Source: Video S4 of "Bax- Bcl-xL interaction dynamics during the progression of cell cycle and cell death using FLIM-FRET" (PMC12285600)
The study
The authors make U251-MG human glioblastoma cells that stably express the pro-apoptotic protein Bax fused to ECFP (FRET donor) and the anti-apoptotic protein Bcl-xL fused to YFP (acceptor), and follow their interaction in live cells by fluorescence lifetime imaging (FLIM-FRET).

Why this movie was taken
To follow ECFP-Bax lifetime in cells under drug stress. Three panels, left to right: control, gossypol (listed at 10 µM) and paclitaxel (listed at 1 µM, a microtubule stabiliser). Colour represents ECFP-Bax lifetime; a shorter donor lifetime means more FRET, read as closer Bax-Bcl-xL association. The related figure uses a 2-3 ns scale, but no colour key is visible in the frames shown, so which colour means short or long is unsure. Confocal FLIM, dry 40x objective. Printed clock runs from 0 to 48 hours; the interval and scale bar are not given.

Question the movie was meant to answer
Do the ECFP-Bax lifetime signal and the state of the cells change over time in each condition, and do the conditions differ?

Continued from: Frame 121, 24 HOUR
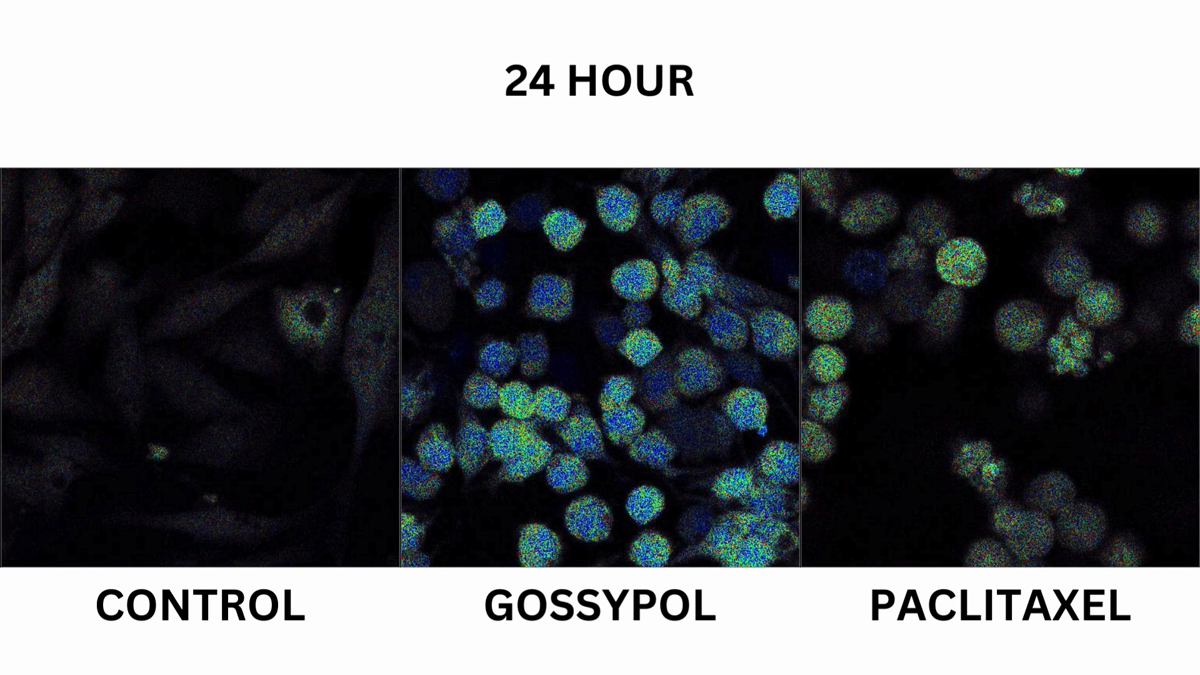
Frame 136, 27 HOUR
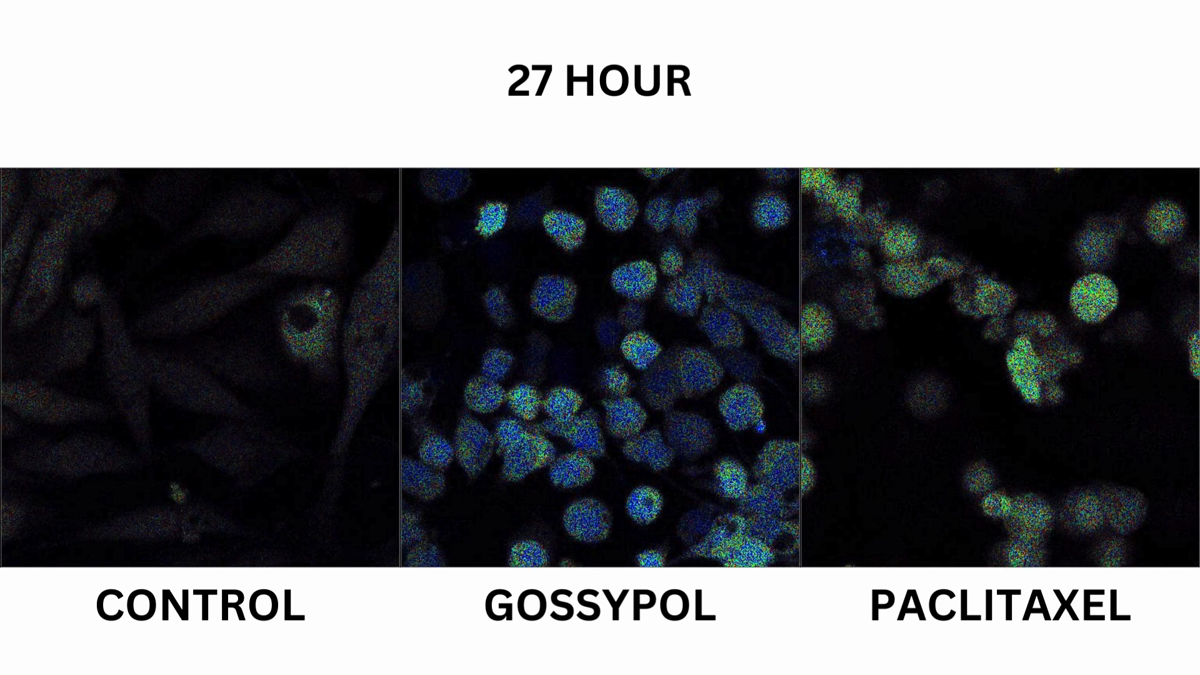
The rounded paclitaxel cells in view are moving from isolated blebbing to wider breakup. Separate spheres have given way to a ragged chain of lobed cells and small bodies, and the left-hand column has largely dispersed. Dying cells probably detach, drift and stick together, so the chain may be partly drifted debris rather than new deaths in place. Where the blebbing cluster was, a dense irregular body now lies among fragments, possibly a condensed remnant. One bright sphere stays smooth, so commitment remains uneven. Fragments and spheres still share similar lifetimes, giving no clear sign of altered Bax–Bcl-xL binding. Cells still attached below this view, if any, cannot be judged.

Gossypol cells mostly keep their places but are dimmer, which favours focus or detection over Bax loss, while their average lifetime drifts further from the other two groups. The bright cell at the upper left has become smaller and spiky, suggesting shrinkage with blebbing or retraction, while the right-hand cell keeps its small protruding body.

Control cells remain spread. The dark hole persists with signal around it, further supporting a surviving vacuolated cell.

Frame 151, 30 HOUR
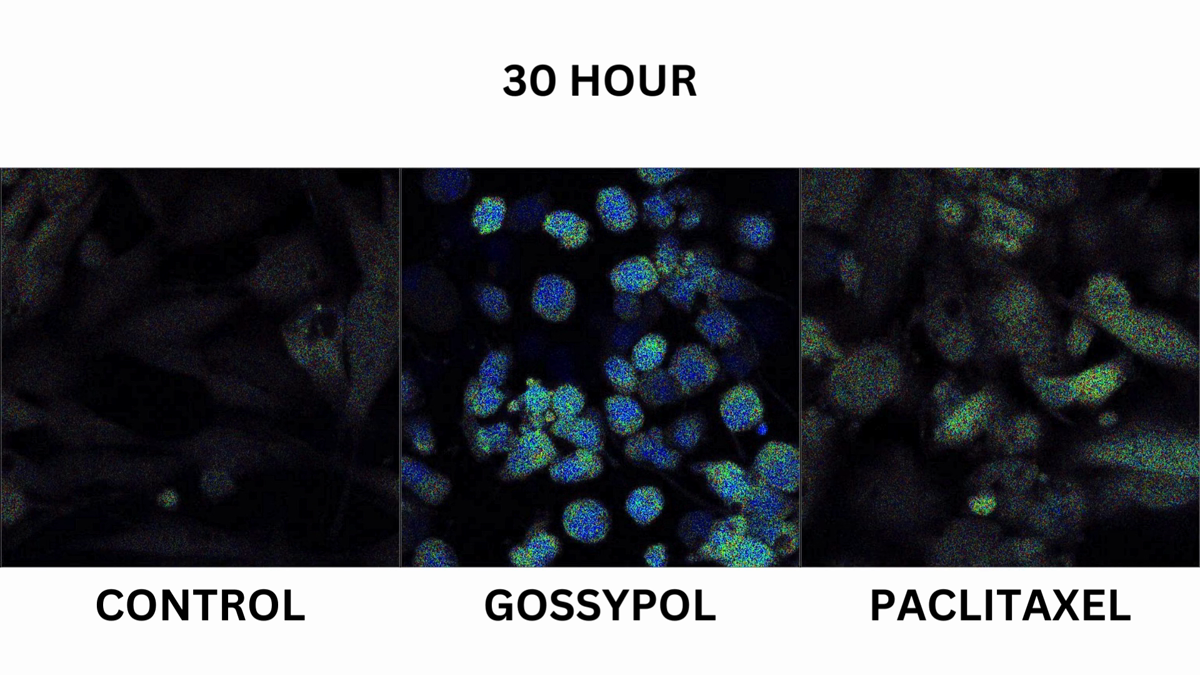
The paclitaxel population cannot have rebuilt itself from fragments in 3 hours, so the broad, elongated cells now filling its field were probably there already, beneath the spheres and debris, and a change of focus or field has brought them into view. The breakup seen so far therefore belongs to a rounded subset of unknown size. Some attached cells may never have arrested, or may have slipped out of mitosis without dividing, a fate known in other cancer cells held by paclitaxel (PMC9520339), but unlabelled chromosomes leave this open. Dark holes in several suggest vacuoles or excluded nuclei, and ECFP-Bax stays diffuse with similar mixed lifetimes.

Gossypol cells are now beginning to break up locally: small round bodies, some ring-like, stud the central cluster and another group at the upper right, resembling apoptotic blebs. Most neighbours stay whole, and the spiky upper-left cell is smooth again, so its shape change was not terminal fragmentation.

Control cells remain spread; the vacuolated cell is now angular, with its large hole reduced to smaller gaps.

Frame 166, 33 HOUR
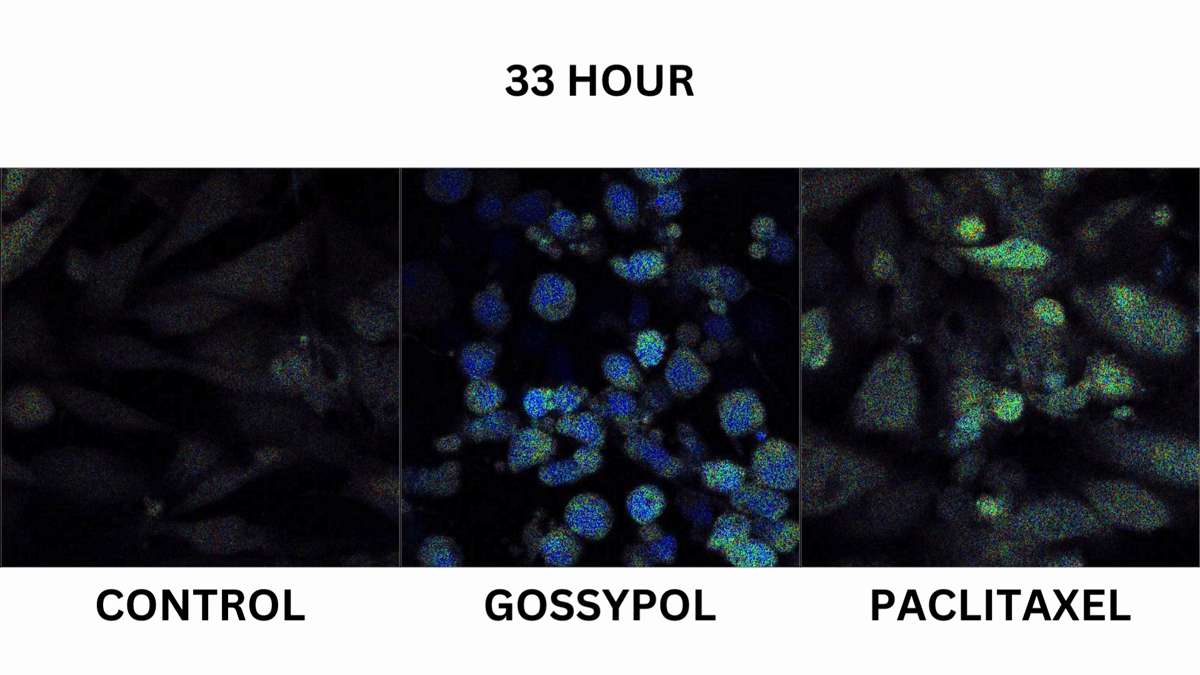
Gossypol-treated cells are now fragmenting one at a time in several places, so prolonged rounding is giving way to execution in a subset. The smooth sphere at the far right has been replaced by three separate round bodies, and a cell at the upper left is now flanked by small spheres, consistent with apoptotic blebs or bodies. Large spheres nearby remain whole, perhaps because cells cross the mitochondrial threshold at different times. Several small bodies have a more mixed lifetime than the intact spheres, possibly altered Bax–Bcl-xL contact, but low signal or autofluorescence could do the same. Bax clusters remain unresolved.

In paclitaxel, broad attached cells persist for a second sample, supporting the view that they lay beneath the spheres. Compact bright spheres and a ragged central group lie among them, so survivors probably coexist with arrested or dying cells. One part of that ragged group now has a lifetime partly shifted toward the gossypol range, while its neighbours do not, so the shift can arise locally without gossypol.

Control cells stay spread, although the vacuolated cell is now irregular and partly open, leaving its survival uncertain.

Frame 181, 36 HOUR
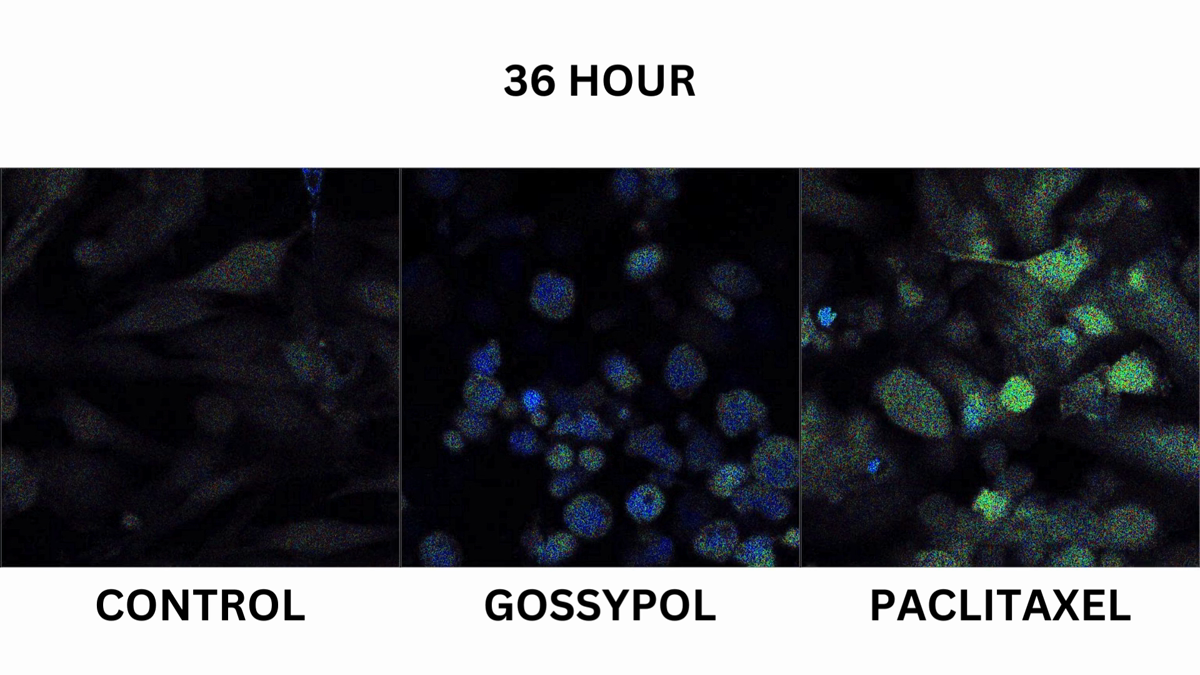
Gossypol-treated cells are now being lost as well as fragmenting. The small bodies that flanked the upper-left cell and the three that replaced the far-right sphere are gone, and several upper neighbours have faded or vanished, probably through detachment or membrane leakage, although the dimmer field allows for some focus loss. In the central cluster, intact cells have given way to smaller balls and one dense, bright body, consistent with apoptotic condensation. Several large spheres persist nearly in place, so death remains uneven.

Paclitaxel cells still show both survival and damage. The attached spindle at the top has drawn its body into a compact mass trailing a long, thin process, suggesting retraction or slow migration. The large triangular cell is now a smooth oval, and beside the ragged central cell lies a dim, lacy body, possibly a leaking remnant. Two small bodies have a distinct, uniform lifetime, probably autofluorescent dead material rather than a Bax–Bcl-xL switch.

Control cells remain spread. ECFP-Bax clusters are still unresolved in all three fields.

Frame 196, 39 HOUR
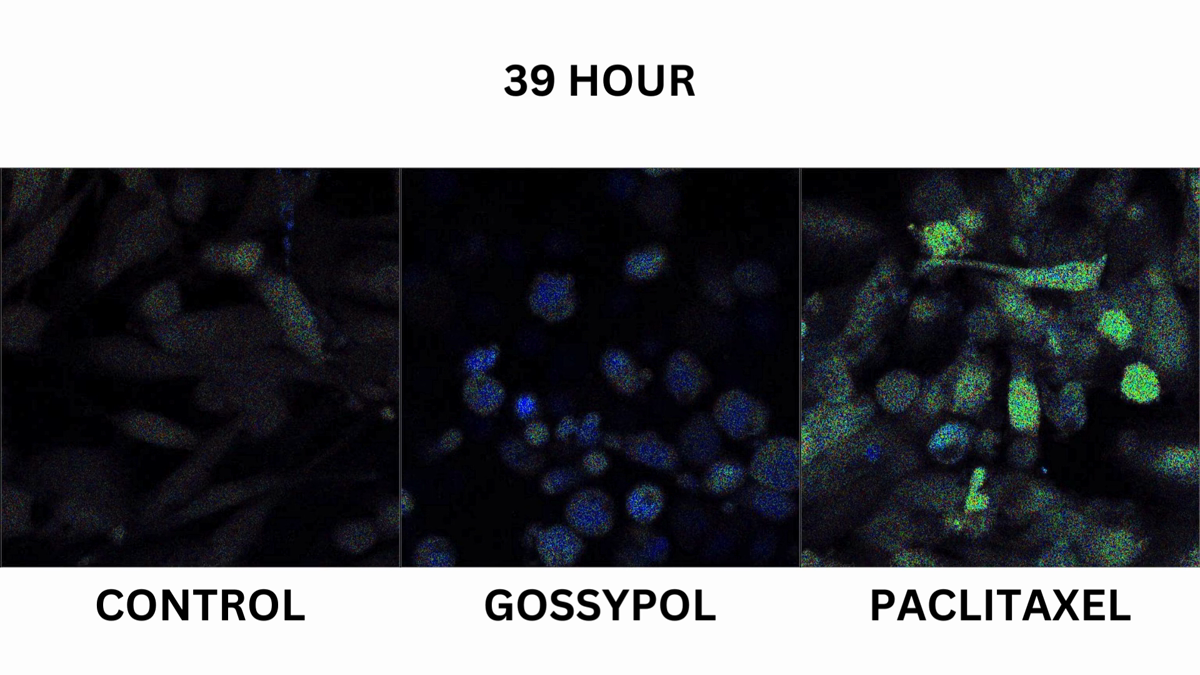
Paclitaxel cells are still splitting between survival and damage. The spindle beneath the upper bright group, compact at 36 hours, has stretched out again with its long process still attached, so that contraction was reversible shape change rather than collapse. Stabilised microtubules may hinder release of the tail, since adhesion turnover normally depends on dynamic microtubules. The large smooth oval is no longer recognisable. The ragged cell and its lacy neighbour have given way to a smooth bright sphere, which may be the same cell rounded up or another that drifted in. Lower down, the star-shaped cell has become a narrow, bent remnant, suggesting shrinkage or breakup.

Gossypol cells barely move, and the central cluster has thinned to smaller, dimmer balls, consistent with slow loss of dead cells, although focus may contribute. An upper-left cell has become lobed, possibly blebbing. The two drug groups keep distinct lifetime ranges, without resolvable Bax clusters.

Control cells remain spread and motile; the vacuolated cell is no longer identifiable, so its fate stays unknown.

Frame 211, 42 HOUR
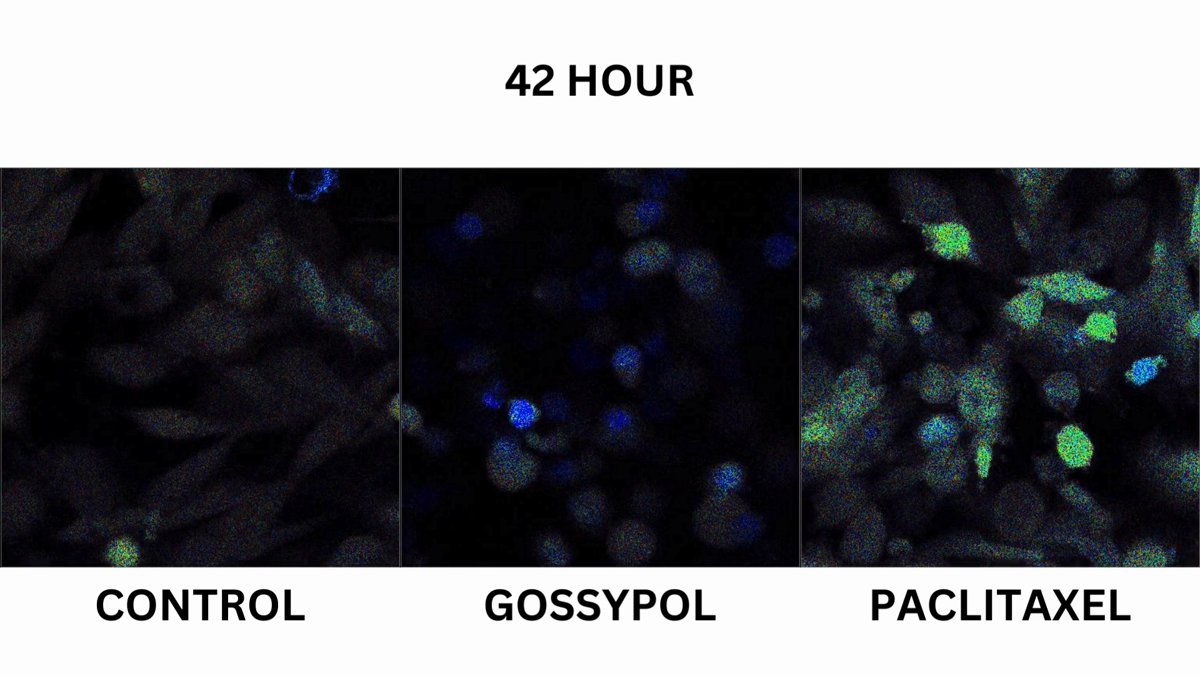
One paclitaxel cell now gives the sharpest candidate yet for a lifetime change at death. The smooth bright sphere at the right has been replaced, in nearly the same place, by a shrunken, knobbed body of similar brightness whose lifetime lies in the gossypol range. If it is the same cell, Bax–Bcl-xL contact may have changed as it died, but a swapped cell could do this too. So could falling ATP, which is known to shorten CFP lifetime without FRET (PMC2974648). A central body with a milder shift has now lasted since 33 hours, so this is not the first. The knobbed body's upper neighbour has become ragged, while the spindle has become a short, tapered cell without its long tail, so paclitaxel did not prevent tail withdrawal for long, contrary to my suggestion at 39 hours.

The gossypol view has changed abruptly: only about a third of its large bodies match one at 39 hours, against nearly all in the step before. Some familiar spheres are missing, and large, dim spheres with mixed lifetimes have appeared beside small, bright bodies. Mass detachment would remove cells but not supply new ones, so a focus shift probably contributes much. The dim spheres and bright bodies are consistent with leaking cells and condensed remnants.

Control cells stay spread; the granular uniform-lifetime ring at their upper edge resembles the ring-shaped cells seen earlier in paclitaxel, so it is probably a cell with little ECFP-Bax.

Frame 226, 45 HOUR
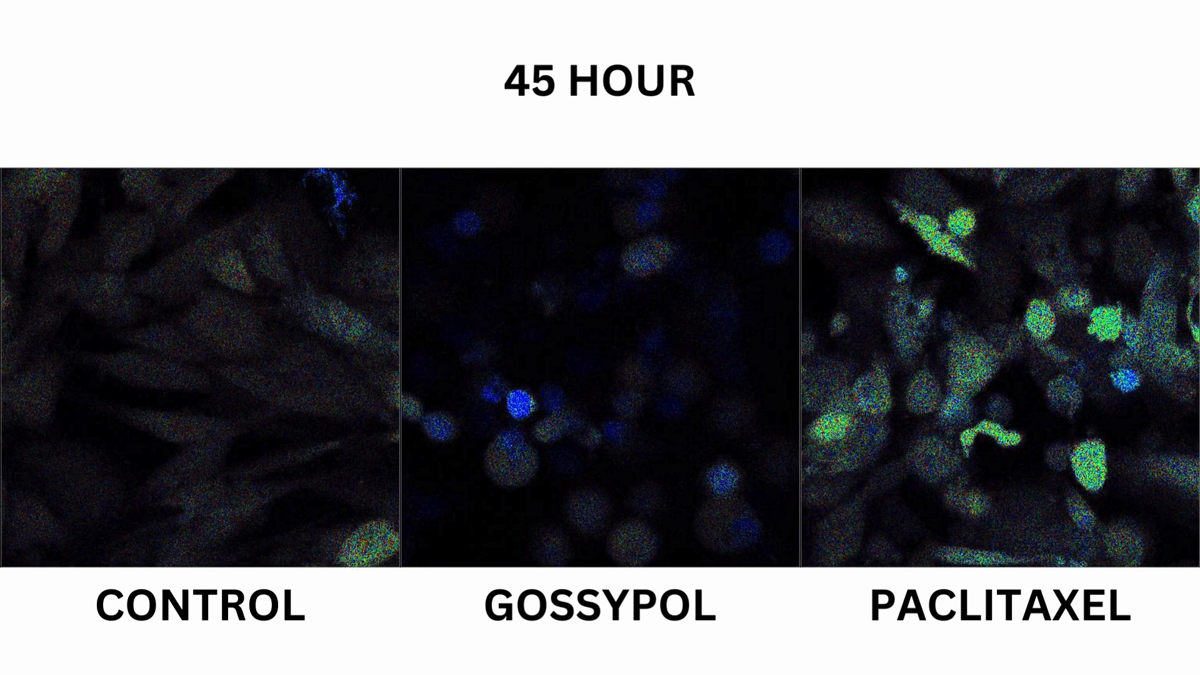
The dying paclitaxel cell has kept its shifted lifetime for a second sample. The knobbed body at the right is now smaller and rounder but still in the gossypol range, so the shift was no momentary fluctuation. Its ragged neighbour remains lobed in place, yet keeps the lifetime of intact paclitaxel cells, so blebbing and the shift are separable. Altered Bax–Bcl-xL contact late in death would fit, as would autofluorescence or changed pH.

Other paclitaxel cells still reshape. The compact cell at the top is replaced by a spindle beside a small sphere, perhaps re-spreading. A bright, bent strand lies near the former narrow remnant; if it is the same cell, it has stretched, weakening my breakup reading at 39 hours.

Most remaining gossypol bodies hold the positions of 42 hours, so cells in this view are not drifting freely. A repeat of the same view cannot tell whether the missing spheres detached or lie out of focus. Two upper and central cells have faded or gone, probably through leakage, detachment or focus.

Control cells stay spread; the granular uniform-lifetime ring has become a ragged strand along a dark space, as a cell changing shape or sampled at another level would. Bax clusters remain unresolved.

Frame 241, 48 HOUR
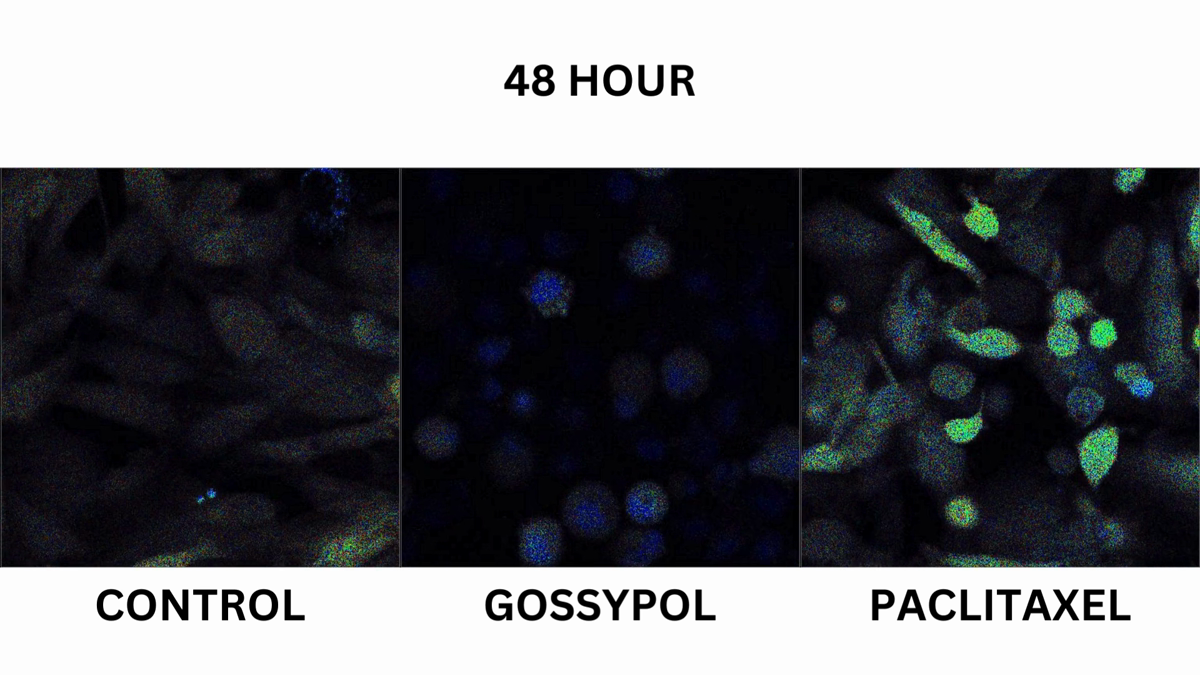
By 48 hours the three populations have separated: controls survive, gossypol cells are mostly rounded, dim and fragmented with some whole spheres left, and paclitaxel cells remain split between survival and death.

The ragged paclitaxel cell has become a smaller, smoother ball with its lifetime unchanged, so shrinkage after blebbing needs no detectable change in Bax–Bcl-xL contact. The knobbed body beside it still has a shifted lifetime, now against a body of more ordinary lifetime. Nearby, the bent strand is probably now a teardrop with a thin tail, while the upper spindle has lengthened, showing reversible contraction and spreading.

Gossypol spheres that were missing at 42 and 45 hours are back in their 39-hour places, including the lobed upper-left cell, now with a knobbly margin resembling blebs, and several spheres at the lower edge. They had therefore probably left focus rather than detached, so the mass loss considered at 42 hours was at least partly a change of view. Dead but tethered cells and stalled living ones would both stay put. The group's distinct lifetime range could reflect altered Bax–Bcl-xL binding, but autofluorescence and the missing key leave the direction unproven.

The granular uniform-lifetime strand in control again outlines a dark centre, so it has reshaped rather than collapsed. Bax clusters were never resolved.

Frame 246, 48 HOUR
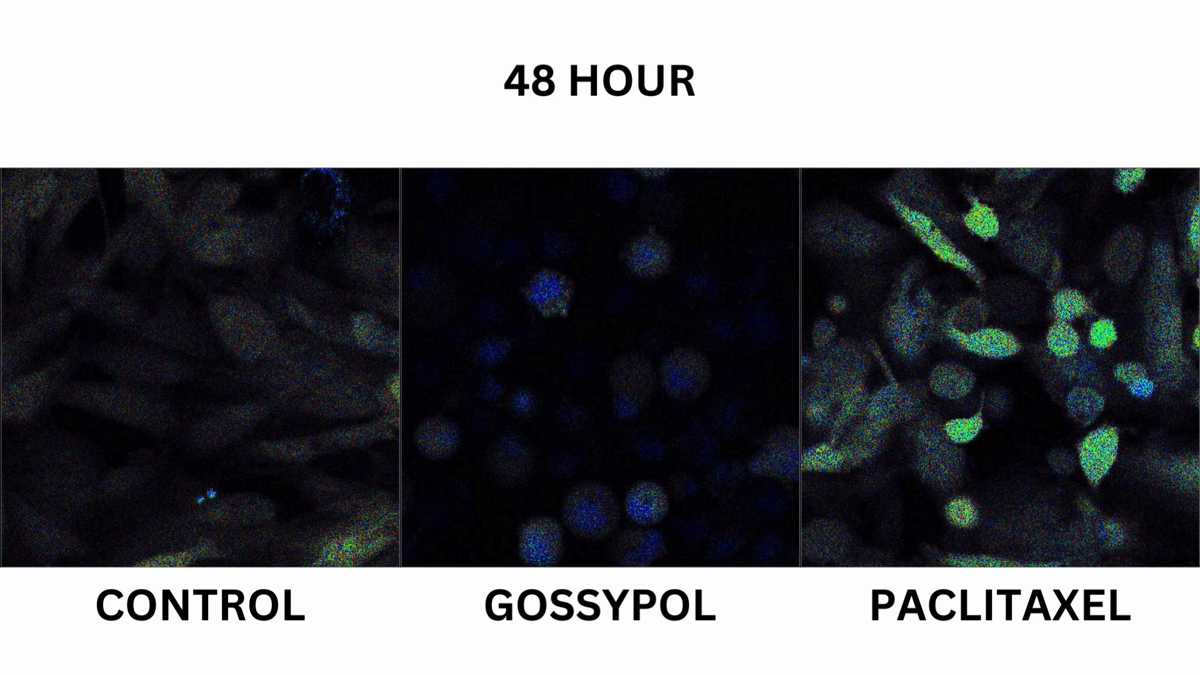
The cells did not change over this interval: every cell, bleb and fragment keeps its shape, place and lifetime pattern, and the clock still reads 48 hours. This is the last time point held on screen, as each 3-hour sample has been, so the stillness says nothing about whether the gossypol cells have stopped dying or the paclitaxel survivors have stabilised.

The held view does help in judging the gossypol lifetime range. The granular ring in the untreated field, probably a cell with little ECFP-Bax, shows a lifetime at or beyond that range, as the granular cells in the drug fields did, and the knobbed paclitaxel body comes close to it. Two tiny bright bodies in control are shifted only partly. Because such a signal occurs without gossypol, it need not report the drug displacing Bax from Bcl-xL; autofluorescence or a changed environment around ECFP in dying cells could contribute. Separating these would need a donor-only ECFP-Bax control and unlabelled cells given the same drug.

